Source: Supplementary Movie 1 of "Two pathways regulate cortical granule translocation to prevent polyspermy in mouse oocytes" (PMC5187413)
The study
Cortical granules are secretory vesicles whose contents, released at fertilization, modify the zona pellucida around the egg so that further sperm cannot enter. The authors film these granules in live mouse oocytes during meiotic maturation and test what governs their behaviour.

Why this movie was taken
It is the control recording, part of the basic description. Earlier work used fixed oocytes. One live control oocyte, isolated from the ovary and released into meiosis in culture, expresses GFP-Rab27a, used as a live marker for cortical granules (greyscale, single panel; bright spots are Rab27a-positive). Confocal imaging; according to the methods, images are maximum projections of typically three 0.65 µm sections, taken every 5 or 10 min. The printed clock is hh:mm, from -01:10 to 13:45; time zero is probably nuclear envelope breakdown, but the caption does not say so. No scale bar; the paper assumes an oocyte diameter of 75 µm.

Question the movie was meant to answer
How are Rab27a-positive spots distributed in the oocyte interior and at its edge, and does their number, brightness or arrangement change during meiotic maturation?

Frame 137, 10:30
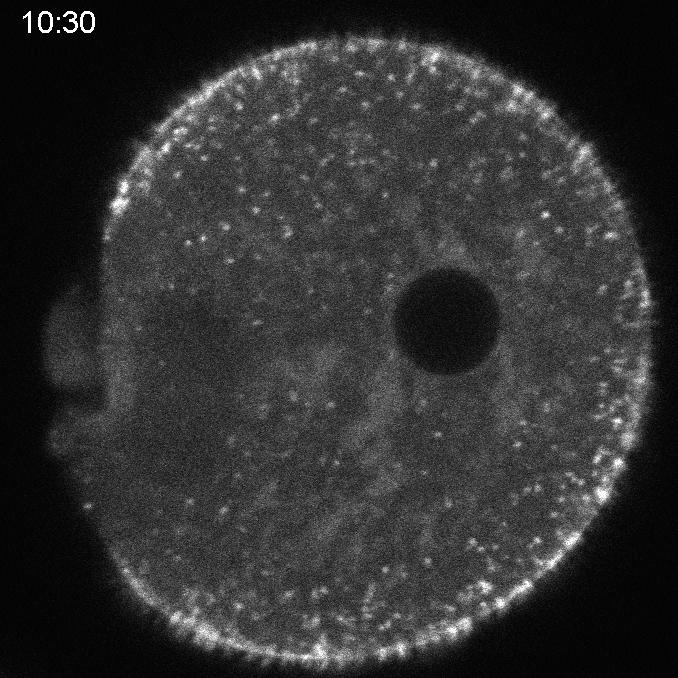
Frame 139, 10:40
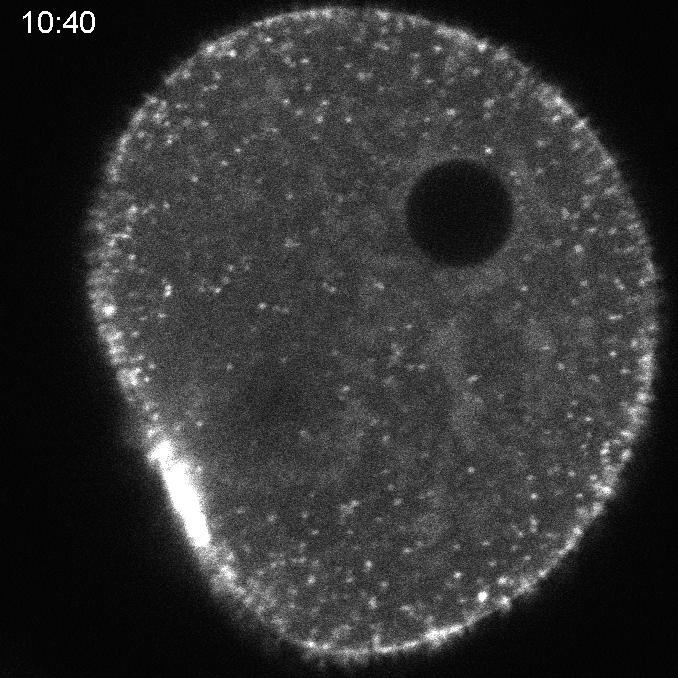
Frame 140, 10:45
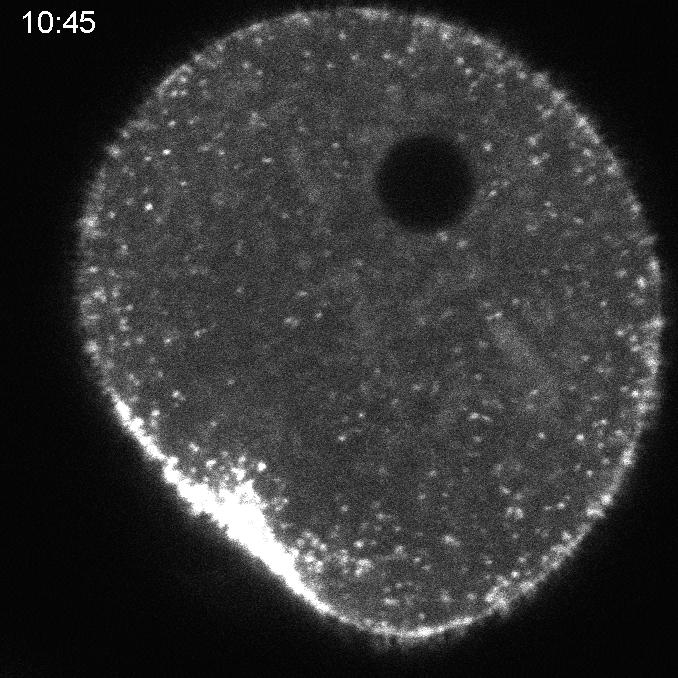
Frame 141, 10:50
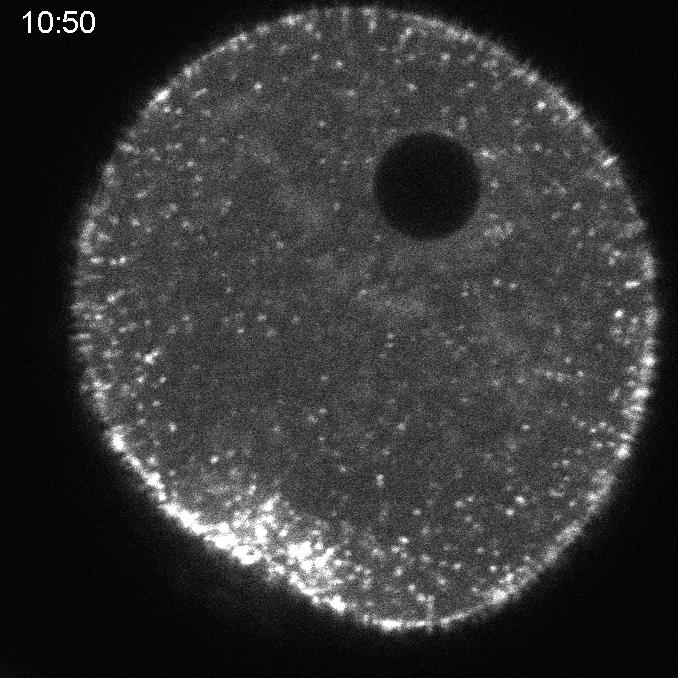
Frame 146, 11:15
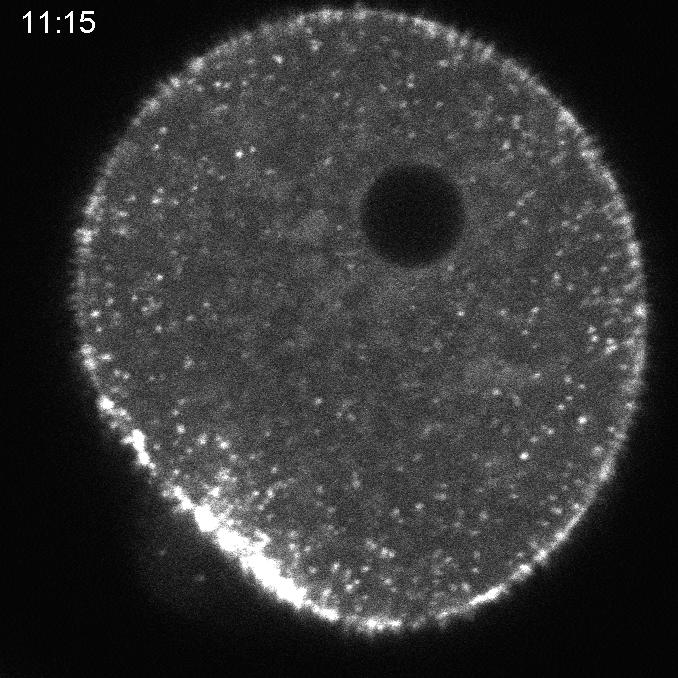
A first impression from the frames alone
Two smooth outgrowths, each facing one half of the divided dark zone, before a single polar body. Seen: at 10:30 two granule-free lobes with a notch between them project from the flattened side. The dark zone beneath has two parts with roughly the same spacing as the lobes, and each lobe lies about opposite one part. Just before, the zone was elongated parallel to the membrane. By 10:40 the lobes are gone from the section and later one polar body is present. Inference: two chromosome sets beside the cortex may each have induced an outgrowth, with one later withdrawn, so the choice of which set is expelled would be made by competition. Twin bulges over a spindle lying parallel to the cortex are known from meiosis II, but would be notable in meiosis I. Ordinary blebs, or two cuts through one irregular polar body, are the plain alternatives.

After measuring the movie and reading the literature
Two-lobed bulge before one polar body
As one mouse egg cell began to expel its first polar body, an optical slice showed two small outgrowths with a notch between them for 5-10 minutes, but the cell was rolling through the slice and no chromosomes were labelled, so one lumpy polar body is the simpler reading and two rival bulges cannot be excluded.

What cannot be tested comes first: no chromosome, microtubule or membrane label and no depth stack exists here, so whether each outgrowth sat over a chromosome set, and whether one was withdrawn, is unknown. Everything below concerns one oocyte and one event.

During the first meiotic division the spindle lies beneath cortex cleared of granules, and half the chromosomes leave in a polar body. At 10:30 two granule-free outgrowths stand on that cortex, separated by a notch (62, 26 and 53 grey levels; background 6). Two parts are still visible at 10:35. Beforehand the dark zone, labelled spindle by the authors, lengthens by about a quarter parallel to the membrane.

The dark zone looks divided in frame 137 only. My two tests disagree. Such a dip is common in ordinary cytoplasm (32% of 1,561 bands), but none of 28 other frames of the dark zone has one as deep. The latter is the fairer comparison and favours the first reader, as does the notch facing the middle of the zone. The claimed equal spacing fails: lobes are about 8.5 um apart, dark parts about 16 um.

The cell rolls at exactly this time. The vacuole turns 15-18 degrees per frame from 137 to 140, and the lobes turn with it by 17 and 9 degrees in the one step that can be measured. The cleared arc leaves the section. Where continued rotation would carry the lobes, a glow rises outside the cell from frame 139-140, and the polar body later comes into focus there. So the lobes most likely left the slice; their disappearance is no evidence of withdrawal. Scatter from the bright cortex may add to the glow.

I favour a single irregular polar body forming obliquely (58%), over twin protrusions (25%) and blebs (17%); these figures are judgement. The one other movie with a polar body, from a perturbed oocyte, shows a single bulge (0 of 1).

The source paper does not report the lobes: its stills skip these minutes and its other figures end earlier. Twin protrusions with collapse of one are established in meiosis II. In meiosis I, oblique spindles that furrow early on the near side and still yield a small polar body are published. What could be new is only a paired outline in meiosis I. Filming DNA and membrane in 3D every minute would decide it.

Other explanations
(1) Two protrusions, one over each chromosome set, one later collapsing, as in meiosis II: about 25%. For: elongation parallel to cortex; divided zone in 137, 0 of 28 other frames; notch opposite the saddle; meiosis II precedent (PMC8448345). Against: 1 frame; lobes 8.5 um apart against 16 um; lobes unequal and only the lower plainly continuous with cytoplasm; no collapse is seen, only loss from the plane; no DNA label.
(2) Anaphase blebs beside or on one polar body: about 17%. For: small, smooth, granule-free, changing within 5 min. Against: confined to the cleared cortex over the spindle. Frames are too far apart to see a bleb grow and retract, so this is untested.
(3) Splice or duplicate-frame artefact: rejected. The lobes last 2 frames, and the frame jump at 137 (difference 23.5 against about 16) goes with a steady rotation of 15-18 degrees per frame.

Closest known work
Nearest: PMC6168559 (opened by passages). Untreated mouse oocytes in meiosis I: most spindles are perpendicular to the cortex at anaphase, some are not (midzone 7.1 um from the cortex, n = 14). These furrow early on the near side; if one pole anchors (n = 13) a protrusion follows and division stays asymmetric. Same: cell, stage, oblique spindle, near-side notch, one polar body. Differs: the passages read describe no pair of protrusions in meiosis I; two empty protrusions are described for meiosis II. It credits an earlier study (Elbaz 2010, not opened) with a parallel meiosis I spindle that rotates. Left as possibly new: only a paired outline in meiosis I, seen in 1 oocyte.
PMC8448345 (opened by passages): the proposed mechanism, in meiosis II: a protrusion over each DNA cluster, a cleft between, one collapses, choice stochastic.
PMC3690527 (opened by passages): two protrusions in anaphase II; in anaphase I a cap over the segregated homologues and one polar body.
PMC3179692 (opened by passages): cap protrusion and one-sided furrow in meiosis II.
PMC3256179 (opened by passages): asymmetric cytokinesis in meiosis I; no twin bulges in the passages read.

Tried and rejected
Dismissing the divided zone as texture: 32% of cytoplasmic bands match it, but 0 of 28 other dark zones do, so the dismissal is withdrawn. Lobe spacing equal to dark-part spacing: 71 against 133 px, rejected. Withdrawal of a lobe by 10:40: cannot be separated from rolling. Automatic lobe segmentation: lobes merge below threshold 50, so no areas given. Fixed-sector glow after about frame 148 is not used, because the outline mask may take in the polar body. Dark-zone bearings at 140-142 (256, 166, 293) are small patches and not used. Twin lobes in other movies: none, only 1 informative.

